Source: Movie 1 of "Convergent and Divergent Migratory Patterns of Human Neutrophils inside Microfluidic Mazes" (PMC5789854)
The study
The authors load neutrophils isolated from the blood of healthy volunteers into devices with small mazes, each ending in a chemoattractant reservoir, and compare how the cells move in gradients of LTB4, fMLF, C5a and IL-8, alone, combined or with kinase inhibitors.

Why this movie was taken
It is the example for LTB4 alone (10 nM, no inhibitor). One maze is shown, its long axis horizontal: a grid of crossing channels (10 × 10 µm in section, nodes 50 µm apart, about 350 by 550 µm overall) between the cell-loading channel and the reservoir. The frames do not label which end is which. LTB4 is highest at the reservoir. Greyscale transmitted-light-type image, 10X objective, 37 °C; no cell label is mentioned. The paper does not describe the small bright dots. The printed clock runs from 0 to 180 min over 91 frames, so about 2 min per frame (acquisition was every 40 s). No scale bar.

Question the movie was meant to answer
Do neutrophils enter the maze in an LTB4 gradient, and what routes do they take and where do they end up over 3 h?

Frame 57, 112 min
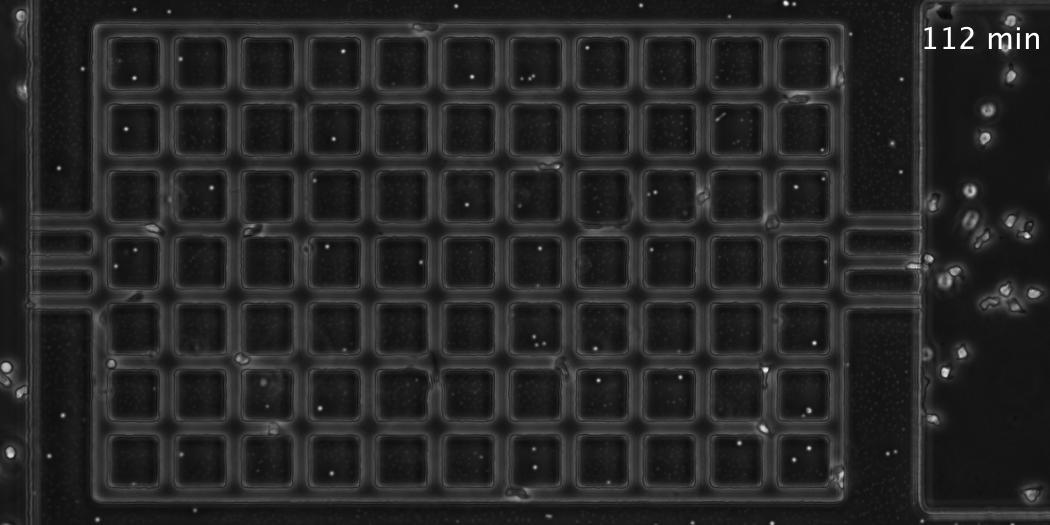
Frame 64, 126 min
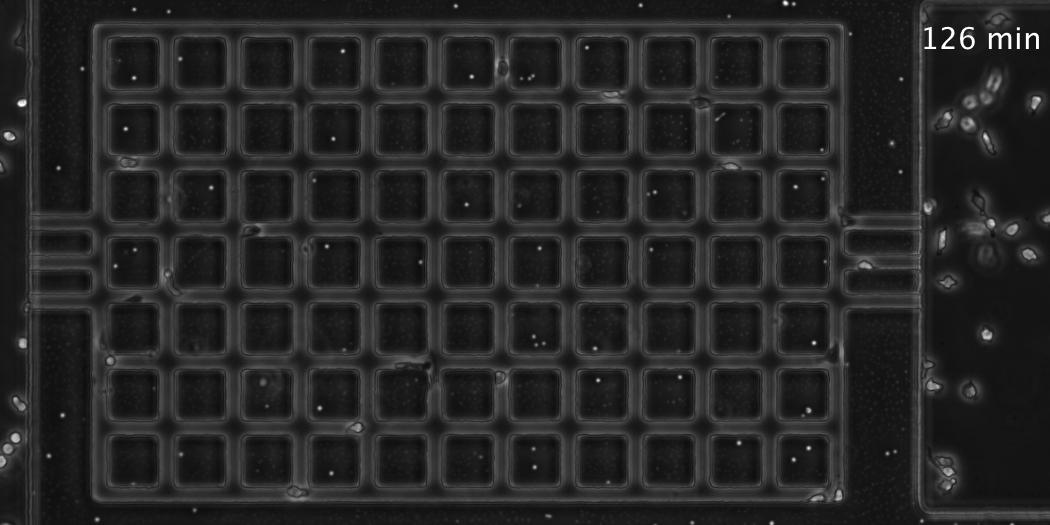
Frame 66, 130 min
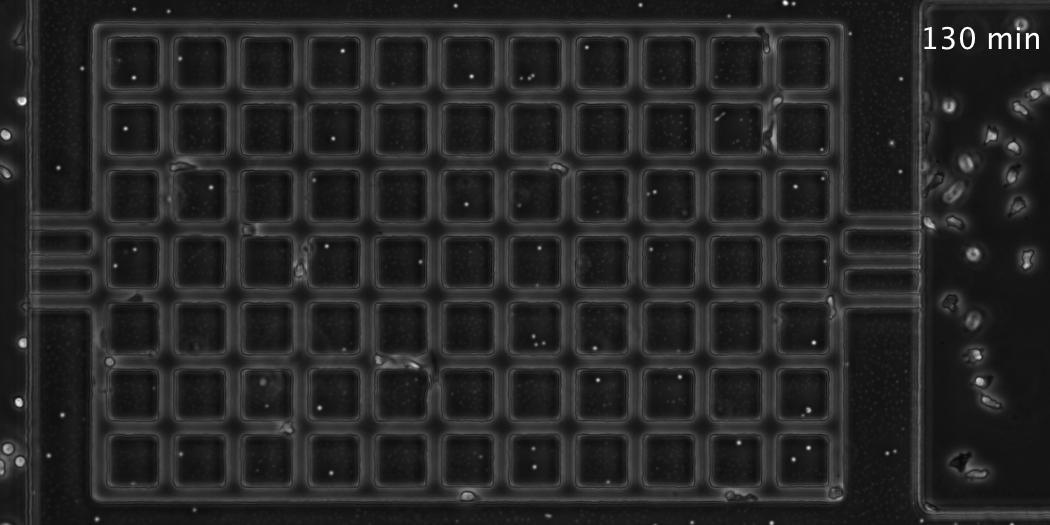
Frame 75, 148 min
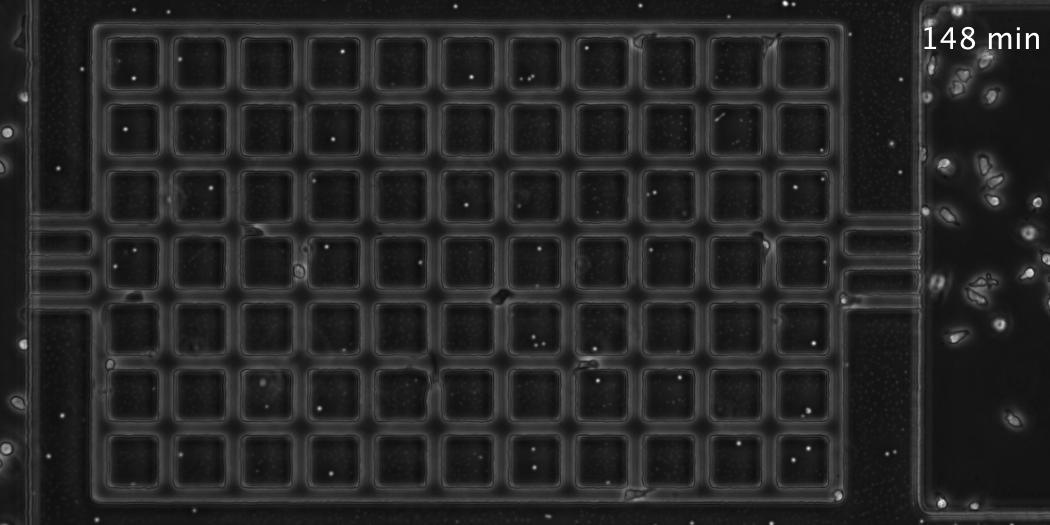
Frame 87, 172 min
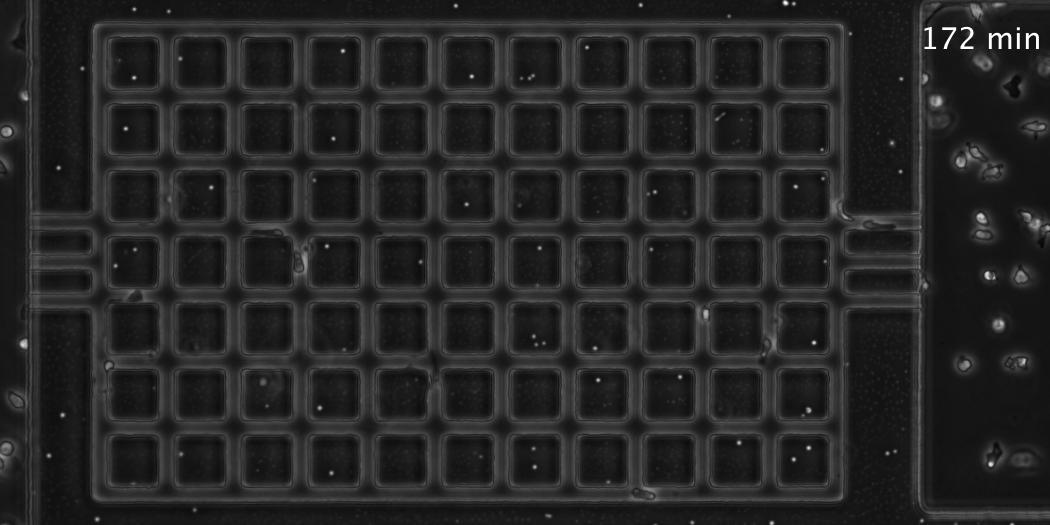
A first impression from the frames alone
Arrested neutrophils sit in the two straight-through lanes, and late entrants turn sideways. Seen: from about 102 min to the end, a dark, flattened body holds position just inside the lane in line with the lower entry. A shape-changing stalled cell holds the third column of the lane in line with the upper entry. The followed late entrants (106, 116 and 120 min) mostly leave along the loading-side edge or cross-lanes instead of running straight in. Established: a neutrophil nearly fills a 10 µm channel, and in other work a cell in a narrow branch alters gradient and hydraulic resistance and sends followers elsewhere. Inference: a few arrested cells could act as living plugs that divert later cells and weaken the LTB4 signal reaching the loading channel, helping to end recruitment. Early entrants also fanned out, and one late cell probably squeezed past, so blockage is partial at most.

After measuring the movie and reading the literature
Stalled cells do not seal the maze lanes
Two white blood cells do stop in the two straight lanes of the maze, about an hour earlier than first reported, but in 3 of 5 close encounters the next cell got past, and no rise in sideways turning after they stopped could be measured.

What could not be tested comes first: there is no tracer, the movie keeps one frame in about three, and there is one maze for LTB4 alone. Any effect of the stalled cells on the LTB4 signal is therefore untested.

The reported cells are real, 2 of 2. A dark, flattened body stays in the first block of the lower straight lane and a shape-changing cell in the third block of the upper one. They stop earlier than reported. The dark body creeps in at about 2.4 µm/min, where the paper's LTB4 cells average 27, and has settled by about 50 min, not 102 min. Other cells also stop nearby, outside the straight lanes.

They do not seal the lanes. Of 5 encounters that could be followed, 3 ended with the next cell beyond the body: two in the lower lane (frames 43-45) and one in the upper (frames 69-71). The lower steps need about 32 µm/min, inside the paper's range; a detour round the block would need about 80. One encounter is ambiguous (frames 55-56). One cell turned away just before the upper body (frames 57-58), which fits diversion.

Sideways turning shows no measured change: edge detections are 40 of 77 before the stops and 20 of 38 after. Cells already run along the loading-side edge at frame 8, and those from the middle entry face a block and must turn. Two results lean the other way or weaken the test. The edge fraction rose from 12/29 to 16/30 around the stops (p = 0.44), and the reader's own window holds only 8 detections. A modest bias cannot be excluded. Movie 3, with no stationary body by the same test, has edge fractions of 0.50-0.73, but it combines LTB4 with C5a, so it is only a loose comparison.

Entry falls around the time the cells stop, so timing does not separate them from other causes. The flattening gradient of Fig. 1D and the published link between flattening and the end of recruitment are a likelier cause. However, occupancy in Movie 3 stays high to the end, and the cause here is inferred.

The mechanism is known: neutrophils in narrow branches send followers the other way, an effect that weakens with width, with no gradient change seen at 10 x 5 µm. The source paper itself plots 2 of about 50 LTB4 cells stopping early (Fig. 4D) and edge-running tracks (Fig. 3A).

Verdict: real stopped cells, misdated. Plugging is contradicted by 3 of 5 encounters, diversion is unsupported, and signal damping is untested.

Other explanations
1) Stalled cells divert followers or dampen LTB4. For: the turn at frames 57-58; the edge-taking lead cell at frame 54; the non-significant rise 12/29 to 16/30; the same mechanism shown in narrower channels. Against: 3 of 5 passages; 40/77 vs 20/38 overall; straight-lane share goes up, not down; other lanes stay open; a neutrophil did not alter the tracer profile in 7x5 or 10x5 µm channels, smaller than these. Small local bias about 12%; a meaningful part in ending recruitment about 4%.
2) Entry declines because the gradient flattens or responsive cells run out. For: Fig. 1D 1-kDa profile about 92-37 at t=0, about 71-50 at 3 h, read from the plot; cessation is tied to gradient stabilisation in PMC5507070. Entry-channel detections go 8, 3, 1, 3, 2, 2 per six frames from frame 19 while moving objects remain in the loading channel. Against: the decline overlaps the stops in time, and in Movie 3 maze occupancy stays high to the end, so flattening alone need not end entry within 3 h. Untested in this movie; about 65%.
3) Debris or a device defect. Against: absent in frames 1-6, moves in, changes shape. About 4%.
4) The stopped cells are another, slower leukocyte type. Not testable; about 15%.

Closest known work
PMC7220926 (opened, selected passages), nearest: followers of a neutrophil take the other branch about 80% of the time; resistance and gradient change. Same: the proposed mechanism. Differs: moving leaders and channels of 15-50 µm2, with a weaker bias and unaltered gradient at 10x5 µm; here the leaders are stationary and the channels 100 µm2.
PMC5507070 (opened, selected passages): recruitment to fMLP reservoirs plateaus at about 90 min with gradient stabilisation; models occluding cells, which may affect diffusion above 6 µm radius. Differs: fMLP and short connecting channels.
PMC5789854 (source): plots early stopping and edge-running tracks.
Left as new: only that in this movie 3 of 5 followed encounters passed a stationary cell in a 10 x 10 µm lane, a minor and expected result.

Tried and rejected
First-block lane counts were dropped because wobble of the stalled bodies adds false detections; they also showed no change (straight share 0.16-0.18). Automatic tracking was not attempted: cells move about one node per frame, so identities are lost in the crowded phase. Entry-channel counts miss most fast crossings. The static-body test finds the known bodies in the main movie, but in Movies 2, 4 and 5 part of its signal is focus change or image-border shift. A passage at frames 29-30 was not counted: the cells were already level with or beyond the body when first seen.

